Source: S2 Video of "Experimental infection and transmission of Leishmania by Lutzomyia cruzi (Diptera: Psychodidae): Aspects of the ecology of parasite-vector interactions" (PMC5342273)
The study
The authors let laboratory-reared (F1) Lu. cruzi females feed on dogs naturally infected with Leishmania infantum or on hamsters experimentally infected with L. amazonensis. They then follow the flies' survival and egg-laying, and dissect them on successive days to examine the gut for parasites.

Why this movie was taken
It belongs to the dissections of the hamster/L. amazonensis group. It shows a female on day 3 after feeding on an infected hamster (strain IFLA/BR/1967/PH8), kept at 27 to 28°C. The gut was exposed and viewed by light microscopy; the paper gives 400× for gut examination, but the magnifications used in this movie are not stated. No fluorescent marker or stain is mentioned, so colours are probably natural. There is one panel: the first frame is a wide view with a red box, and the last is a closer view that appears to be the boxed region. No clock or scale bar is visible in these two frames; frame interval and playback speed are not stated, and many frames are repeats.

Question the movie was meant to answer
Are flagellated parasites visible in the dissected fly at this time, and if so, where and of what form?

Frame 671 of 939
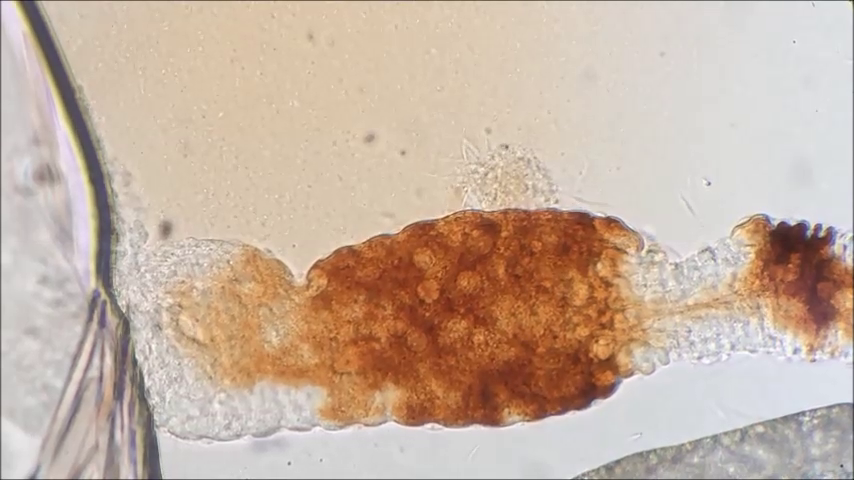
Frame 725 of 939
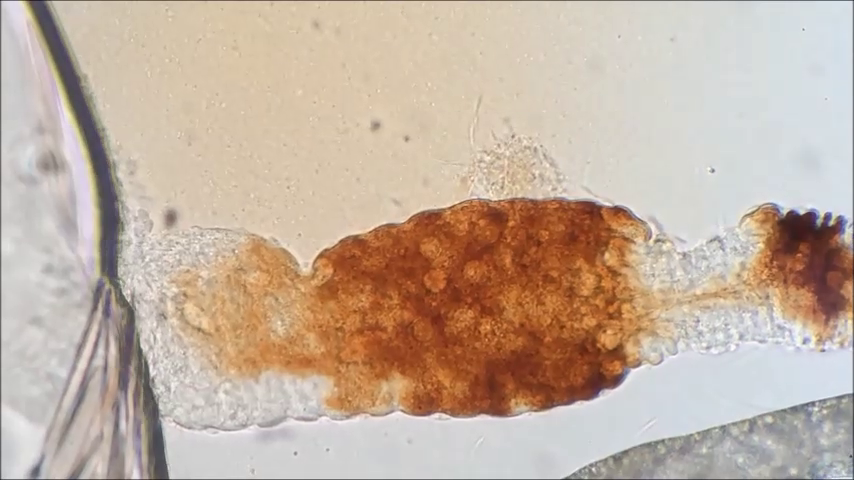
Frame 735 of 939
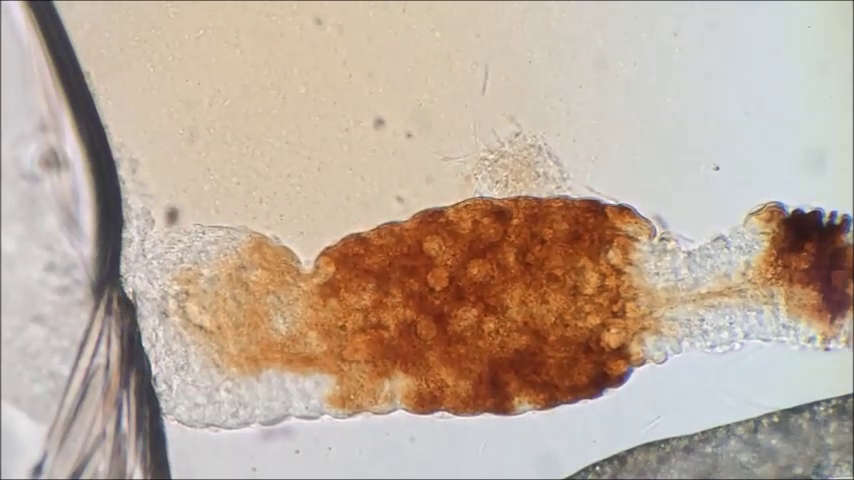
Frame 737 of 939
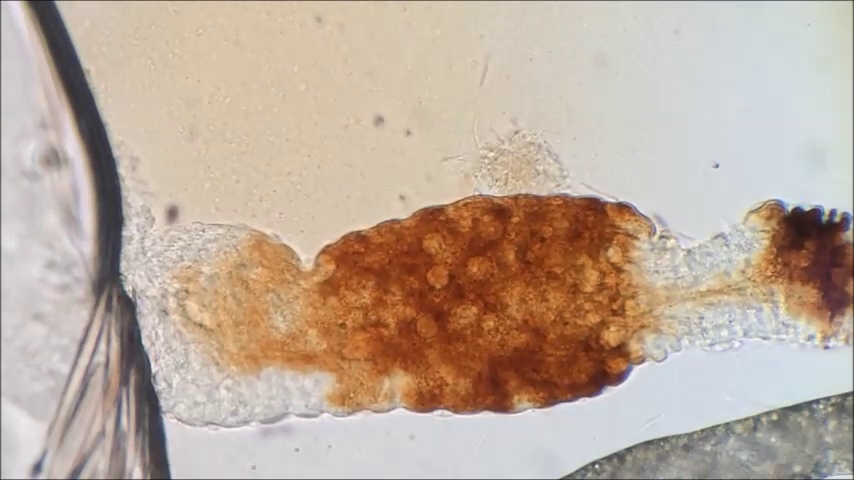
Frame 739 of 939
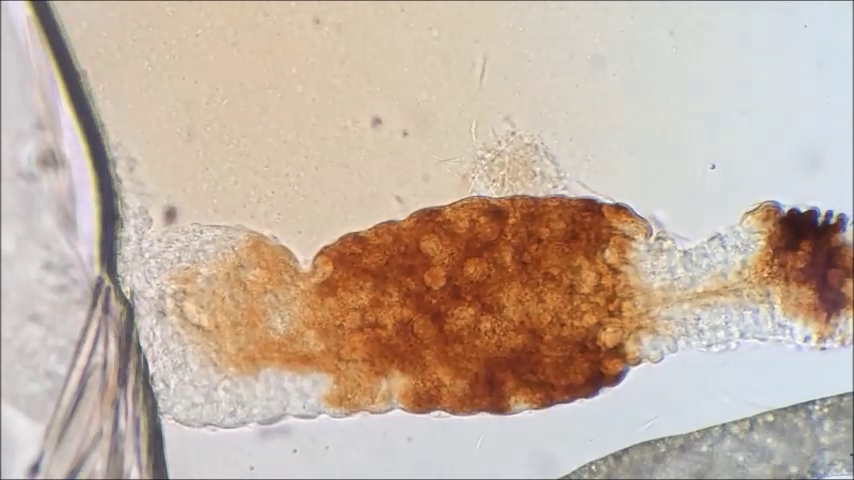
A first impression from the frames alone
A slender motile cell appears to leave a held pair at the clump edge and swim outward. In the frames, two projections stand together at the clump edge. A slender body then slides beyond their tips (about 725-729), a gap opens (735-739), and the body moves away from the gut and out of view by about 763. One projection stays rooted, and no swimmer was seen approaching that spot first. Rosettes of promastigotes joined by their flagella are known. Watching one release a cell would suggest the aggregate is dynamic and can seed free swimmers. Inference: the pair could be two neighbours in a rosette, or sister cells finishing a division. The focus changes, so a swimmer arriving from another depth is not fully excluded.

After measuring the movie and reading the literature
Parasite swims off from a clump's edge
In one dissected sand fly, a slender parasite that had stood beside another at the edge of a clump for about 90-100 movie frames slid past its neighbour and swam away, and a second, less clearly traced one left the same clump about 80 frames later.

What cannot be tested here comes first: no z-stack, label or uninfected control exists, so adhesion, the identity of this cell and the nature of the clump remain open. The evidence is one clearly traced departure and one probable departure from one clump in one fly, and none of 2 other movies shows a traceable release.

The clump on the outer wall of the blood-stained gut segment has slender bodies projecting from it. One at upper left stands in place from at least 461 to about 900. The reader saw a second body beside it leave, and that is correct. The two stand together to 715; the right one then shortens from its clump end as a dark segment extends beyond the tips, and a gap is open by 729. The freed body is 38.5 px long, wobbles, and moves outward at 2.6 px/frame; the fastest of 262 tracked specks and texture points moved 0.33. It is a swimmer, not drift.

The pair was young. Before about 609 the second cell is absent; it comes into view at the clump edge at about 617, swings across and meets the rooted cell by 629-637. It stayed about 90-100 frames. No lateral approach was seen, so it came from within the clump or from another depth. This gives little support to sister cells finishing division.

Focus did shift near arrival and departure: the gut index rose from 3.77 to 4.35 while the cuticle index fell from 1.71 to 1.24 over 615-645. But at nearly matched sharpness the second cell is absent at 585-597 and present at 699-711, so focus alone does not explain it. The flip from bright to dark on leaving still suggests a different or changing depth. A swimmer that nosed in and slipped out again would look much the same.

A probable second departure occurs at the left edge at 803-841, leaving a thin projection. It is weaker: the pair is not resolved in every frame, and the swimmer sharpens abruptly at 803.

S3 has rearranging star-shaped groups but no clean exit; S1 is too coarse. The fly was opened, so nothing shows that this happens in an intact gut.

The paper uses S2 for metacyclic forms in head and valve, and the passages read do not mention the clump. The nearest opened work reports that Crithidia may attach in pairs, one of which typically detaches and swims away. What is left as new is a small case of that kind with a presumed Leishmania cell on fly tissue. I rate it real, but of modest interest.

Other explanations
(1) A visitor from another depth nosed into the clump, stayed and left without adhesion: about 40%, a sub-version of the best reading. For: late, defocused arrival during a focus change; bright-to-dark flip. Against: it rose at the clump edge and its inner end stayed there. (2) A swimmer merely passing over or under the clump: about 12% for event 1, more for event 2, where continuity at 799-803 is weak. Against for event 1: long dwell and stepwise sliding out of the pair. (3) Sister cells finishing division: about 7%. Against: the second body swings in from a separate base some 15-20 px away; not excluded for earlier division inside the clump. (4) One bent cell: under 3%; the other body stays full length. (5) Flow, drift or registration artefact: under 3%.

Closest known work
PMC11520290 (opened): in cultured Crithidia fasciculata, parasites sometimes attach in pairs and one of the pair will typically detach and swim away (their Video S2); rosette cells can divide into two swimmers that leave. Same: a pair, one stays, one leaves. Differs: another genus, on plastic, with attachment established. Left as new: one clear and one probable departure of a presumed Leishmania cell beside a rooted neighbour, on dissected fly tissue; attachment not shown. Search listings only, not opened: PMC10195081 and PMC11322530 (Leishmania adhesion to the fly), PMC6615630 (motility needed in the fly). Leishmania rosettes themselves are established knowledge.

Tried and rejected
Stage drift; passive flow; focus as sole cause (matched-focus frames, a check, though focus did shift near arrival and departure); repeated frames (only the stills at 417-419 and the last frame repeat); the right-side swimmer as the source, since it stays on the right. The late top swimmer does not start at the clump; whether it is an earlier departed cell returning was not tested. The row-profile tracker failed. No conversion to micrometres or seconds: no scale or true interval is given.

